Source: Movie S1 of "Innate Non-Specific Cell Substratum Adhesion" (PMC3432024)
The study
The authors place Dictyostelium discoideum amoebae in a microfluidic device with eight chambers of increasing flow, and measure how well the cells stick to different surfaces, with or without small molecules added to the buffer or enzyme treatment of the cells.

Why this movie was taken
It is a close-up of cells in chamber 8, the one with the fastest flow, in plain buffer (20 mM sodium potassium phosphate) with nothing added. The cells are strain AX4, growing (not starved), and carry a red nuclear marker that is not shown here. The image is DIC (transmitted light, grey, no fluorescent label), single panel, 63x objective. One frame per second, starting 30 s before the flow is switched on; 71 frames. Shear stress during flow is 6.5 Pa. The caption does not name the surface (probably untreated glass) or the flow direction, and no scale bar or clock is visible in the frames supplied.

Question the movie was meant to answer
What do individual cells, and the surface around them, look like before and after flow begins?

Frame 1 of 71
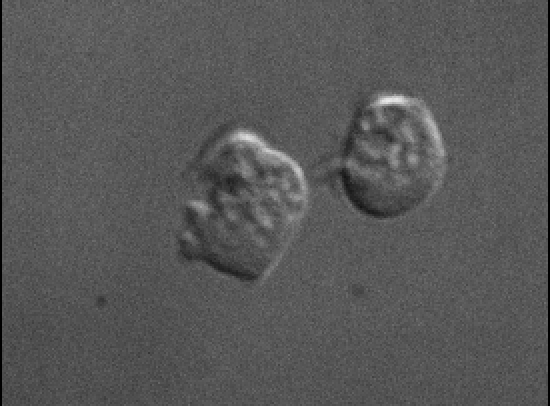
Two growing *Dictyostelium* amoebae sit on the chamber floor in still buffer, 30 s before flow, so whatever shape they have now comes from their own cytoskeleton and their grip on the surface. Each is a soft body inside a contractile actin-myosin cortex. Actin polymerization pushes out pseudopods and filopodia, while myosin II pulls in the rear. In other work, attachment has been linked to membrane proteins such as SadA and the integrin-like Sib proteins, with talin coupling them to actin; nonspecific forces such as van der Waals attraction may also contribute. A crawling cell must keep making and releasing these contacts. The flow will load them with 6.5 Pa of shear, testing whether they hold and whether the cell can reshape itself in response.

The larger cell is irregular, with small knobs on one flank and an angular corner, which suggests an active or locally tethered edge. Its neighbour is rounder and more compact, with a thin process reaching toward the larger cell. That could be a filopodium or a retraction fibre; one frame cannot say, nor show whether it touches. Vesicles and vacuoles, contrasted by refractive index, make both interiors granular, as expected of intact, feeding-stage cells. The surrounding surface shows no obvious cell-derived trails.

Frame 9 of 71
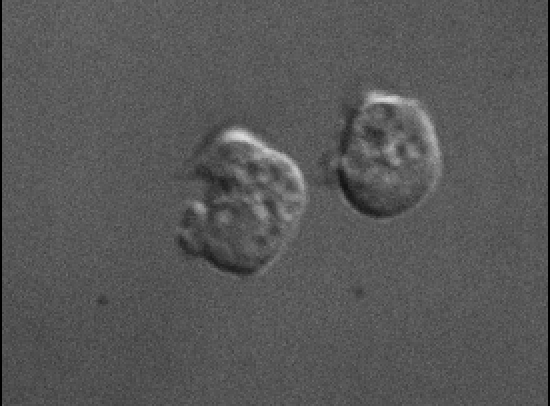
Still without flow, both amoebae remodel their edges while largely staying in place, as expected when actin assembly and cortical contraction act against contacts that continue to hold. Over these 8 s the larger cell draws in and blunts its angular corner, probably because myosin II tension pulled in an edge whose local attachment had weakened. Its paired knobs persist on the opposite flank, so they are not blebs that swell and retract within seconds.

The rounder cell's thin process loses its distinct outer length, leaving a short stub and a faint smear. It may have retracted or swung out of focus, so filopodium and retraction fibre both remain possible. That cell also raises a small shoulder at its upper edge, perhaps a starting pseudopod, and its body shifts very slightly toward its neighbour. Vesicles rearrange from second to second in both cells, probably through motor transport and cytoplasmic movement, showing that the cells are active before any shear arrives.

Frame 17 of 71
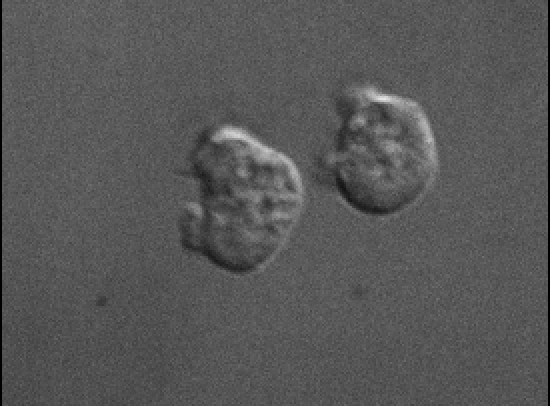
The rounder cell now commits to a protrusion: the shoulder suggested earlier bulges past the body outline over the second half of this interval, on the side toward its neighbour. Growth over several seconds fits an actin-driven pseudopod, although a pressure-driven bleb cannot be excluded. Its hazy outline suggests that it lies outside the focal plane, perhaps not yet gripping the floor. The stub lower on that flank persists, so some of the earlier process remains.

In the larger cell, a ring-like vesicle near the edge facing its neighbour is clear early, then becomes indistinct. It could be a contractile vacuole emptying, since this dilute buffer drives water into the cell, but a macropinosome or movement out of focus would look similar. The paired knobs merge into a smoother lobe, and a thin spike stands out above them, probably a filopodium or retraction fibre. Both bodies shift only slightly, so remodelling continues while their attachments largely hold before flow.

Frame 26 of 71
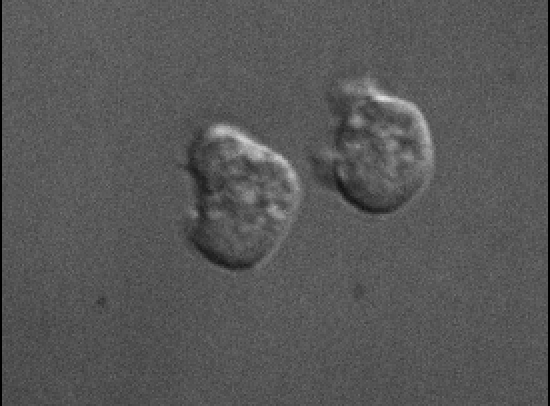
The rounder amoeba keeps creeping toward its neighbour in the last seconds before flow, while the larger one mainly changes shape. If these cells are about 10 µm wide, typical for this species, the rounder cell's far edge has drawn in by roughly 1 µm since the first frame, a pace that fits slow crawling. The larger cell's body barely moves meanwhile, so a stage drift carrying both cells equally cannot explain it. No mark on the floor is available as a fixed reference, however, and a slight buffer movement cannot be excluded.

The larger cell gradually fills the notch beside its lobe, whose outer limit barely advances. Cytoplasm has probably flowed into it while the lobe partly drew back. The opposite edge retreats a little, and somewhat faster toward the end, consistent with cortical contraction and release of contacts there. The thin spike shortens mainly because the body moves up to its base.

The rounder cell broadens its upper protrusion, whose growth over many seconds favours an actin-driven pseudopod over a single bleb. Its flank stub also swells into a hazy lobe, mostly late in the interval. Both remain blurred, so their grip on the floor is unknown.

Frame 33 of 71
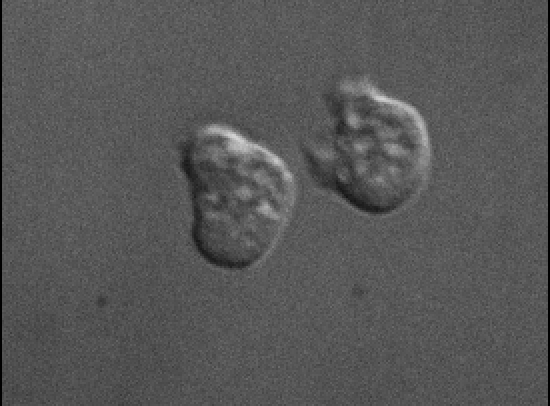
Both amoebae keep their grip as the scheduled flow onset passes, about 2 s before this frame. Neither is swept away or abruptly deformed, and their slow shift in the same direction began beforehand. Either their contacts and cortex are resisting the shear, or the flow has not fully developed; these frames alone cannot separate the two. In the companion movie with glucose in the buffer, both cells are gone one second after the scheduled onset. Because sugars weaken adhesion (PMC4172474), that shows flow can arrive promptly in this setup, though not that full shear does. Resistance is therefore the likelier reading here.

The larger cell is reorganizing its outer flank. Its lower lobe is gradually absorbed, leaving a smooth, slightly concave margin, while the upper part pushes outward and swallows the base of the earlier spike. Actin assembly is probably now favoured there, with cortical tension drawing in the old lobe. The edge facing its neighbour retreats slightly, which again fits slow crawling.

The rounder cell extends its flank lobe into a broader, pointed protrusion, mostly in the last few seconds. Because this growth began before flow, it is probably a continuing actin-driven pseudopod, although shear could now be helping to stretch it. Its upper protrusion persists with little net advance.

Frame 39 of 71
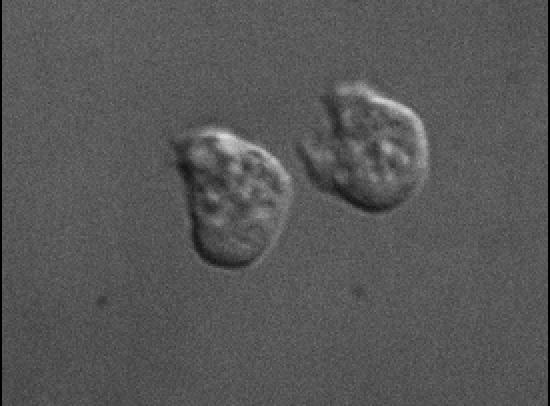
Eight seconds after the scheduled onset, both amoebae still hold the floor, but the larger one is gradually picking up speed. Its upper outer corner gains roughly 0.8 µm and the edge facing its neighbour draws in by about 0.6 µm since frame 31, taking the cell as about 10 µm wide. That is a little faster than in the last seconds before flow and several times faster than at the start of the movie for the retreating edge. Because the quickening began before the scheduled onset and shows no step at it, crawling probably started it; drag may be adding to it.

The larger cell's lower end shifts much less, so the cell becomes more wedge-shaped, as expected if actin assembly concentrates at one front and cortical tension pulls in the opposite side. The rounder cell's far edge creeps no faster than before, so any drag now acting is carried by its contacts.

The rounder cell broadens its flank lobe slightly toward its neighbour, while its upper protrusion becomes less ragged and stops advancing. The two flank a persistent notch. They may be competing pseudopods, but growing AX4 cells also drink fluid through macropinocytic cups, and two raised rims around a hollow could be one seen from the side; no closure is visible.

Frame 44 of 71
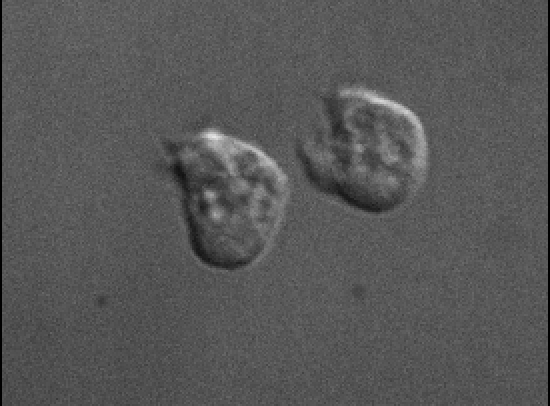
Thirteen seconds after the scheduled onset, both amoebae still hold their places, and the larger one keeps building its front. Its upper outer corner advances by about 1 µm in 5 s, taking the cell as about 10 µm wide, and sharpens into two short, spiky processes pointing away from its neighbour. Because they extend beyond an advancing edge, they are more likely filopodia or the ragged rim of an actin-rich pseudopod than retraction fibres, although flow could be drawing out thin membrane. The opposite edge now draws in about half as far, and the lower end less again. The cell is thus both stretching its front and bringing its upper body along, which suggests that contacts on the side facing its neighbour are being released.

Inside that cell, vesicles gather in the middle while the lower end becomes smoother. Cytoplasmic flow or motor transport may be shifting organelles toward the front, but a small focus change could also hide them.

The rounder cell's upper protrusion draws back slightly, probably under cortical tension, while its flank lobe holds. The notch between them stays open, so competing pseudopods and a macropinocytic cup both remain possible.

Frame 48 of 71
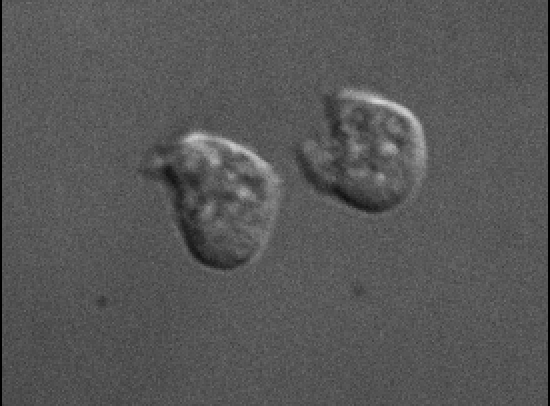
Seventeen seconds after the scheduled onset, the larger amoeba's upper body follows its front at an accelerating pace, and its hold begins to give. Taking the cell as about 10 µm wide, the upper body moves about 0.2 µm in the first second and about 0.6 µm in the last. The spiky processes lengthen into a ragged projection, the shoulder behind them advances, and the edge facing its neighbour draws in. The lower end creeps at first, then slips by about 0.2 µm in the final second, so what anchored it is probably weakening. Actin assembly at the front followed by contact release would give this order, but steadily quickening steps also fit shear peeling contacts that carry ever more load. The neighbour's body moves only slightly, so any downstream drag is not moving both cells alike.

A dark, hollow vesicle near the larger cell's retreating edge narrows and fades. It may be a contractile vacuole discharging, though movement out of focus would look the same. Vesicles stand out differently in both cells by the end, so a slight focus change may contribute.

The rounder cell's upper protrusion loses its fine tip, while its flank lobe and the open notch persist; there is still no sign of cup closure.

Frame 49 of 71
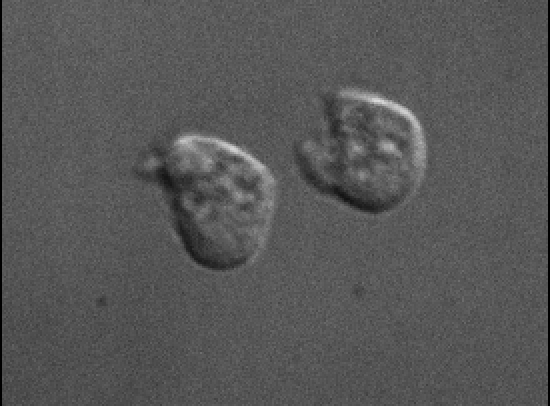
The larger amoeba now tips toward its front, with its whole body shifting in one second: about 0.7 µm at the front shoulder, 0.5 µm at mid-height and 0.25 µm at the lower end, if the cell is about 10 µm wide. It therefore leans around its lower end, but that end is slipping too rather than staying anchored. The front projection advances, the edge facing its neighbour draws in by a similar amount, and a small pointed corner there is lost. A local contact probably let go, allowing cortical tension or drag to pull the edge in. The neighbour hardly moves in the same second, so this is real cell motion and not a shift of the stage.

Half a micrometre per second is fast for growing-cell crawling, and the step is larger than the one before it. Shear is therefore probably tilting a partly released body. The rounder cell's stillness does not exclude drag, because it may simply grip better. Its lobe and open notch persist, with a slight outward shift at most.

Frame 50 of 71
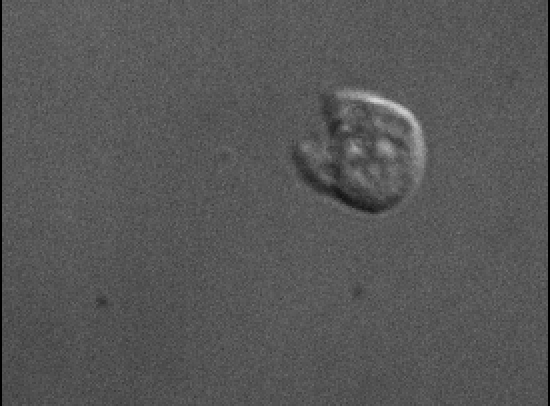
The larger amoeba has lost its hold: between 18 and 19 s after the scheduled onset it vanishes in a single frame interval, far too fast for crawling. Flow is therefore almost certainly acting by now. At 6.5 Pa in a water-like buffer, fluid a few micrometres above the floor moves at tens of millimetres per second, so a freed cell leaves the view between exposures.

The preceding lean, with steps that grew each second and a lower end that had begun to slip, now looks more like the start of peeling than crawling: as contacts let go, those remaining carry more load, until they fail together. A faint speck lies within the former footprint, near the side that had been retreating. It is perhaps membrane residue or debris the cell covered; otherwise the failure looks clean at the cell–surface contact.

The rounder cell stays attached, its flank lobe reaching only slightly outward. Under nominally similar shear, it probably has stronger or better-distributed contacts, or a lower profile.

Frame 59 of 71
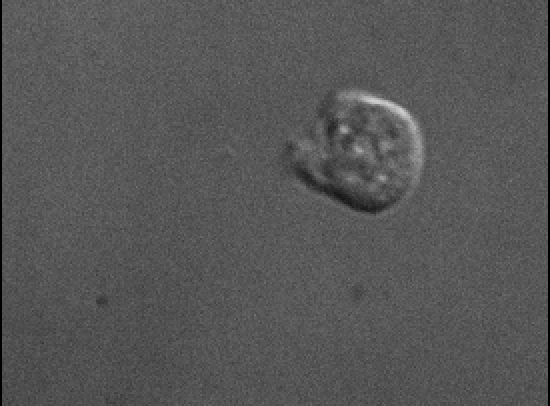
The remaining amoeba withstands another 9 s of shear and keeps remodelling, so its contacts hold while its cytoskeleton stays active. Its flank lobe creeps outward and becomes more ragged at the tip, and the margin joining it to the body straightens. That slow advance, well under a body width, fits actin-driven protrusion. The lobe points the way the lost cell leaned, probably downstream, so drag may be helping to draw it out.

The opposite edge barely draws in, with no abrupt lean like the one that preceded detachment, so peeling is not evident. The upper corner rounds slightly, probably under cortical tension. The notch grows hazier but does not visibly close, leaving the macropinocytic-cup idea unsupported. Vesicles keep rearranging, showing a living, motile interior.

The faint speck in the lost cell's footprint stays despite the flow, and its relief-like contrast suggests a real object, so it is probably stuck to the floor. That allows a small adherent membrane remnant, though debris remains possible. Its stillness also indicates that the lobe's advance is real and not stage drift.

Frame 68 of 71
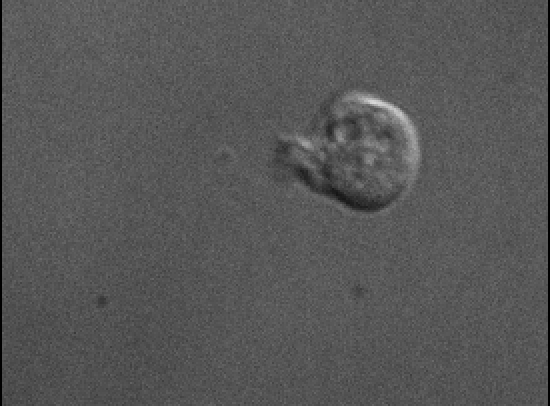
About 37 s after the scheduled onset, the remaining amoeba still holds the floor while it separates into a rounded body and a ridged lobe. The lobe lengthens by small steps, and its margin, straight earlier, becomes indented where it joins the body. If the cell is about 10 µm wide, the tip gains roughly 1 µm in 9 s, a plausible pace for an actin-driven pseudopod. The ridges may be actin-supported folds or ruffles, while cortical tension probably rounds the body behind them. Drag could also be stretching the lobe downstream.

The far edge draws in only slightly, with no sudden lean, so the cell is mainly reshaping rather than peeling. DIC cannot show whether its contact area is shrinking underneath.

Near the notch, a ring-like vesicle gradually becomes distinct, perhaps a contractile vacuole filling or a macropinosome, though movement into focus could do the same; no cup was seen closing. The speck in the lost cell's footprint remains stuck.

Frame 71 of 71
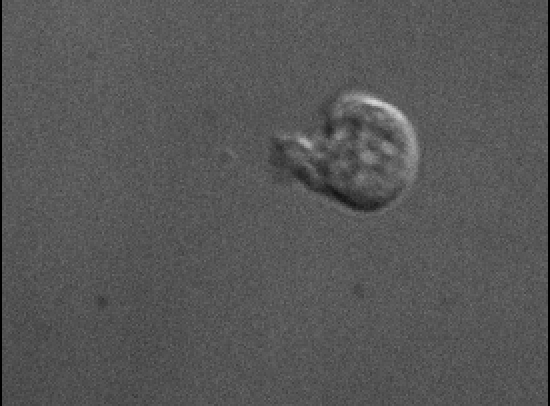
The remaining amoeba still holds the floor as the movie ends, 40 s after the scheduled onset, so its contacts have outlasted its neighbour's by more than 20 s. It keeps remodelling: the ridged lobe gains a sliver at its tip while the far edge barely moves, so there is still no sign of peeling.

The notch deepens as the hazy margin above it draws in, probably under cortical tension, and the ring-like vesicle just inside loses its outline within about 2 s. A contractile vacuole discharging there would fit both the speed and the place, and is now likelier than a new macropinosome. However, vesicles across the body also grow coarser, so a small change in focus or cell height could have hidden it.

The speck in the lost cell's footprint stays put. These two cells show that attachment can fail abruptly in one and hold in another under nominally similar shear; why they differ, DIC cannot say.

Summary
A growing *Dictyostelium* amoeba stays put while its contacts with the floor carry the drag on its body, yet it must keep making and releasing those contacts to crawl. Actin assembly probably drives the protrusions seen here, and cortical tension the retractions. In the 30 s before flow, both cells remodelled their edges; the rounder one crept about 1 µm toward its neighbour, and the larger one began to move the same way in the last seconds. Scheduled flow onset (about frame 31) produced no abrupt change.

The larger cell kept quickening afterwards. It built a ragged front while its neighbour-facing edge drew in, and between 14 and 18 s its upper body went from about 0.2 to 0.6 µm per second (assuming a 10 µm cell). It leaned around its lower end, which itself slipped in the last 2 s, and by 19 s (frame 50) the cell was gone, within one frame interval. That fits shear peeling a partly released cell, its last contacts failing together. The neighbour held to 40 s (frame 71) without quickening, its flank lobe lengthening slowly into a ridged projection while its body rounded, with no visible peeling.

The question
Partly answered. Before flow (frames 1–26), the cells are granular, active and attached, with changing protrusions, on a floor with no obvious trails. The dark dots in the background recur at the same places in the companion glucose movie, so they are dust in the optics, not marks on the floor. After onset (frames 33–48), the rounder cell remodels at a similar pace while the larger speeds up. The larger cell then leans (frame 49) and vanishes (frame 50), leaving a nearly clean floor with one faint, stuck speck; the other stays and extends a lobe (frames 50–71).

The abrupt loss is clear. When full shear arrived, which way it ran, and how much reshaping it caused are not. In the glucose movie, both cells vanish one second after the scheduled onset, so flow can arrive promptly in this setup. A blurred passing object there is drawn out along nearly the same axis as the lean here, though not which way it travelled. Two cells cannot give a detachment rate, and DIC does not show the contact area or thin residues.

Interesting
1. In plain buffer one cell held for about 18 s and the other for at least 40 s; with glucose, both companion-movie cells were gone in one second. The contrast fits sugars weakening adhesion (PMC4172474), but four cells in two runs with different shapes cannot prove it. Here loss followed front extension and an accelerating lean, so crawling may open a weak moment when contacts release. The sequence is clear, the cause uncertain. Tracer beads would time the flow; interference reflection microscopy would follow contact area until loss, with and without an actin inhibitor.

2. Both cells protruded and shifted the same way before scheduled flow, at unequal speeds, so stage drift alone does not explain it. The rounder cell's far edge crept no faster after onset, which argues against drag driving it. A shared cue such as a chemical gradient is possible, but two cells could agree by chance; low confidence. Tracking many cells in sealed chambers, then with flow reversed, would test this.

3. A speck stayed in the lost cell's footprint through at least 21 s of scheduled flow. It could be torn membrane, meaning some contacts outlasted the membrane around them, or debris the cell had covered; low confidence. A membrane dye or labelled adhesion protein, imaged by TIRF before and after loss, would distinguish them.

